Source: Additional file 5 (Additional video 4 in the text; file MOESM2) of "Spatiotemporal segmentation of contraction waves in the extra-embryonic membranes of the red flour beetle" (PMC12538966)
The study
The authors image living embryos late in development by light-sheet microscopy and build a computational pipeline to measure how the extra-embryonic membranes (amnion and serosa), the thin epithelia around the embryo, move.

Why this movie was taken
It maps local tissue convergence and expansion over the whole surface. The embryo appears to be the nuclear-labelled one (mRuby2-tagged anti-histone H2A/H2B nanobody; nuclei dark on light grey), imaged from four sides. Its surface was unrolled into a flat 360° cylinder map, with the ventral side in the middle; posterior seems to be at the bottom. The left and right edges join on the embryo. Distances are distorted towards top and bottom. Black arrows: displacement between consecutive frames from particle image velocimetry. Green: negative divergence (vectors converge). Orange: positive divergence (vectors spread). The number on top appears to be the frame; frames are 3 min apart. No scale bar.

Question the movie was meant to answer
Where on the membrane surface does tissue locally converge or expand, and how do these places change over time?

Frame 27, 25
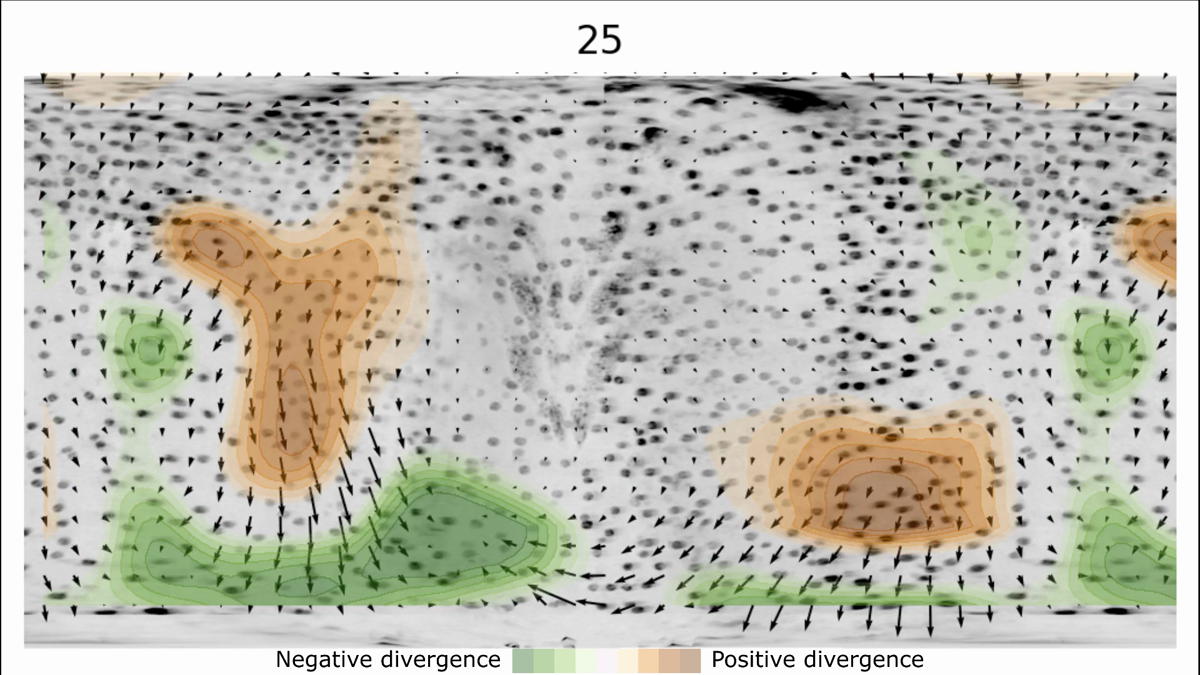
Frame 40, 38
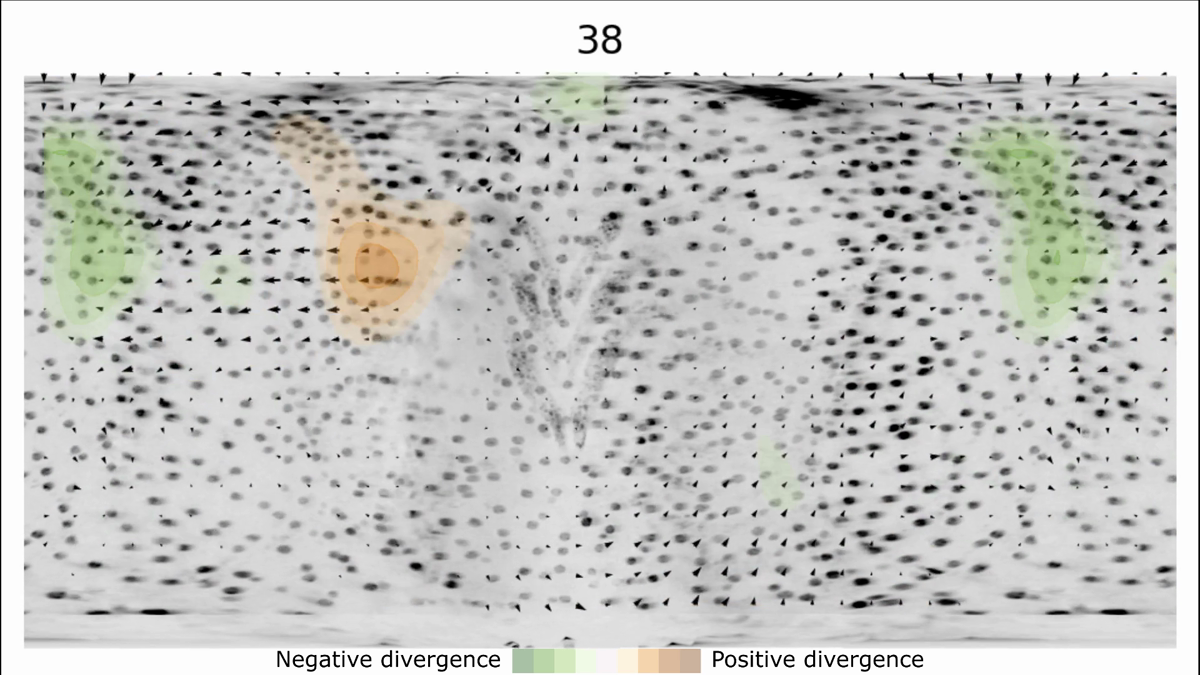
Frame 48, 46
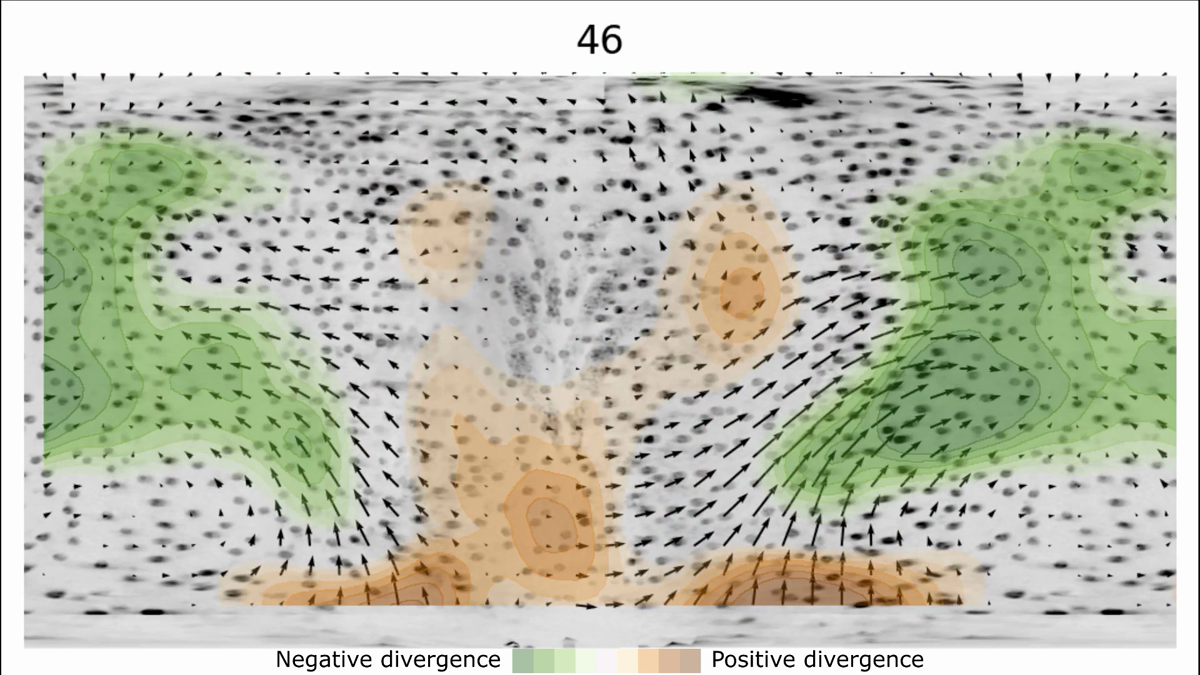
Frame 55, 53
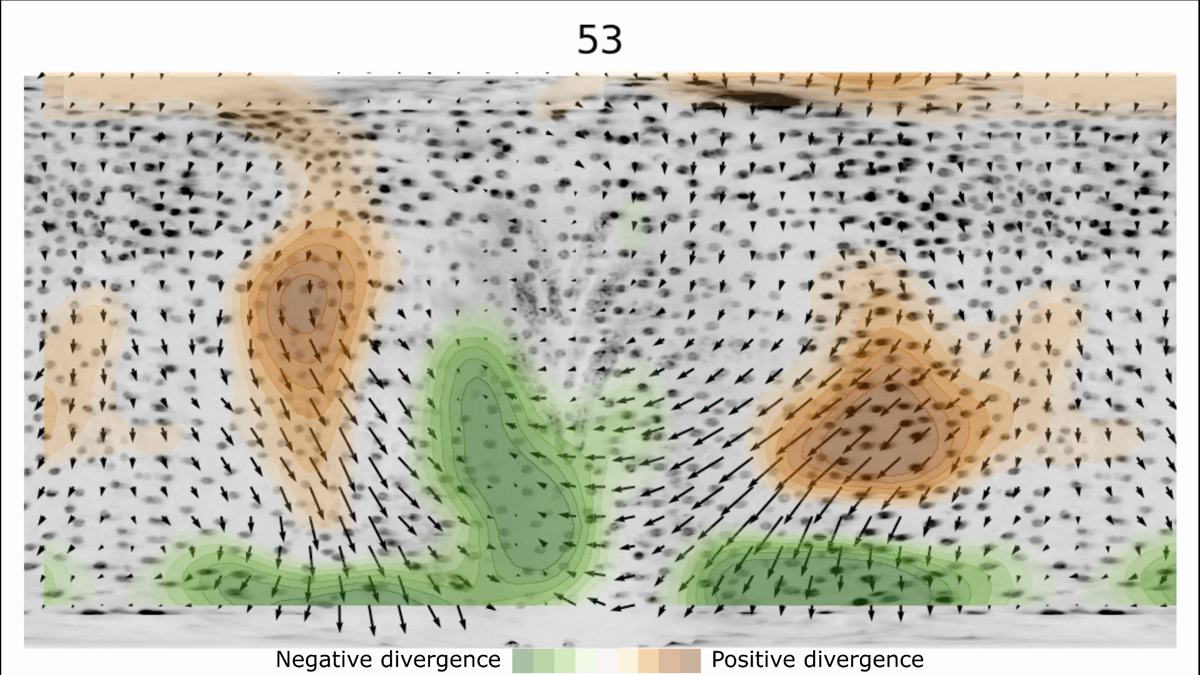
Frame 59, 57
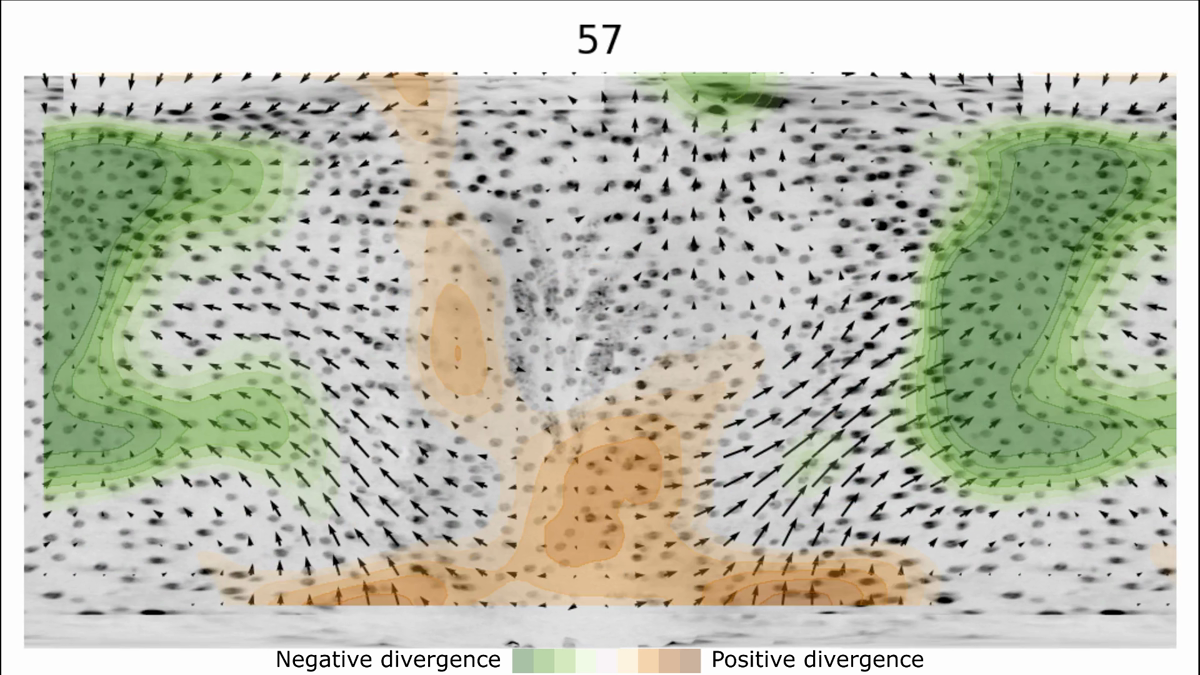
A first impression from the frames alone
A train of large surges, mostly recoiling, precedes rupture and tends to accelerate; the last surge does not recoil. Seen: coordinated ventral-posterior flow near clock 25, 42-43, 53, 64, 73-75 and 80-81. The first five reverse; the sixth leads into sustained posterior ventral flow. Gaps are about 51, 30, 33, 27 and 21 min. Established: membranes open near the anterior ventral side late in development and then withdraw by serosal contraction. Inference: rupture may depend on repeated loading or on growing surges crossing a threshold, rather than on one triggered contraction. Yolk or embryo contractions are alternative drivers.

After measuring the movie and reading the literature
Rhythmic membrane surges precede the beetle membranes' rupture
Before a beetle embryo's outer membranes break open they surge and spring back repeatedly, which the source paper already reports; in this one embryo the front end also pulled back in two steps, after the last two surges before rupture, and sprang forward only when the membranes broke.

What could not be shown comes first. Nothing in these files tests whether the surges cause rupture or which tissue drives them; myosin block, paralysis and scoring of many unselected embryos are missing. Two general claims came out against the reader: gaps shorten in only 5 of 9 embryos, and the last wave before rupture is the tallest in only 2 of 6.

In the late Tribolium embryo the amnion and serosa open at the front and withdraw over the back. The surges before this are real: PIV on the raw nuclear projections finds 6 of 6 on both flanks, with gaps of about 50, 32, 33, 27 and 24 min and amplitudes well above baseline. The first five recoil along the posterior-ventral axis (77-188%), though slow dorsal drift inflates this and the posterior part alone returns incompletely in waves 4 and 5. The sixth runs into retraction posteriorly but reverses dorsoventrally, so 'does not recoil' is half right. It starts 6-9 min before visible opening on the right flank, but with almost no lead on the left.

None of this is new. These are the contraction waves that the source paper was written to segment: five before rupture and one after in this embryo (Figs 1, 3, 4), with more embryos in Fig 2 and Additional file 3. The authors call their frequency roughly constant and their origin and function unknown. The serosa is the likeliest driver, since it contracts even without rupture in Tc-zen2 RNAi, but yolk or muscle is not excluded.

The reader missed one thing. In this embryo the anterior tip creeps from 19 to 24 um, jumps to 35 and 43 um after wave 4, moves to 56 after wave 5, reaches 60, and returns to 34 and 27 within two frames of rupture, while the posterior tip stays put. Four of four views agree. On the map this appears as the sudden green field and chaotic anterior arrows from clock 67, so that green partly reflects changing surface shape. The paper plots an anterior point with 'sporadic velocity peaks'; I found no description of the retreat in the passages read. The nearest relative is the head pulled off the anterior pole in Tc-zen2 RNAi.

The retreat and rebound are seen; a load-storing ratchet is a guess. Only 2 of 5 waves gave a step, at different phases, in one embryo, and posture change or separation from the shell would look alike. Rupture tending to fall when the next wave is due is not established (p = 0.027, median 0.11 with reading error).

Verdict: the surge train is in the source paper, acceleration and growth are not general, and the anterior retreat is a lead for other multi-view embryos.

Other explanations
1. Embryo muscle twitching drives the surges (about 0.07). For: the authors name twitching as a source of spurious detections. Against: minute-scale coherent motion with slow return. Paralysis not done.
2. Yolk contractions drive them (about 0.2). For: rhythmic posterior-to-anterior pulses cross the dorsum in early Tribolium dorsal closure, and undulations across yolk and dorsum are known in other insects. Against: later stage, opposite direction. Not excluded.
3. Drift, registration or PIV artefact (about 0.02). Against: posterior tip fixed within about 3 um, two thresholds, four views.
4. The sixth surge is simply rupture (about 0.4). For: motion peaks at t=83 as the opening appears; left flank has no clear lead. Against: right flank starts 6-9 min before visible opening. An earlier unseen amnion opening could undo this.
5. The anterior steps are embryo posture change, separation from the eggshell or fluid loss, not serosal squeezing (about 0.5). For: head and membrane move back together; the first step comes late in wave 4, in the dorsal return. Against: the 2016 paper infers that serosal pull displaces the head in Tc-zen2 RNAi. No marker here separates these.

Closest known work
PMC12538966 (source, opened): same embryo, same waves. What is left: the anterior step retreat and rebound as a described event, and the check that acceleration and growth are not general.
PMC4786423 (2016, opened by keyword passages; nearest for the anterior steps): amnion starts rupture in an anterior-ventral cap; serosa contracts autonomously; in Tc-zen2 RNAi the unopened membranes are pulled and the head leaves the anterior pole. Same tissue and similar head displacement, but in a knockdown where rupture fails. Left as new: two-step retreat before normal rupture with rebound at rupture, in one embryo.
PMC3828757 (2013, opened by keyword passages): rhythmic posterior-to-anterior pulses in early dorsal closure; after rupture and opposite direction.
PMC11274815, PMC9574642, PMC7645651: seen in search only, not opened.

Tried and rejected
- Acceleration as a rule: rejected. Rank correlation of gap with order is negative in 5 of 9 (DS0001, 2, 4, 6, 7) and zero or positive in 4 of 9 (DS0003, 5, 8, 9). Gaps were read by eye; I left out two faint early waves of DS0009, whose longer gaps would favour slowing early and faster late.
- Growth to a threshold: rejected as a rule (2 of 6).
- Rupture phase-locking: p 0.015-0.034 on the readings, lost under reading error (5-95% range 0.01-0.63); DS0004 and DS0008 show only a slight speed rise at rupture. Not claimed.
- Anterior flank PIV does not give a clean story: wave 1 also recoiled little (0.18), wave 3 fully (1.39), waves 4-5 not at all; the outline, not this, carries the claim.
- Dense optical flow gave no output; first PIV grid stopped at step 29; replaced by regional PIV.
- Drift as cause of the anterior steps: rejected.

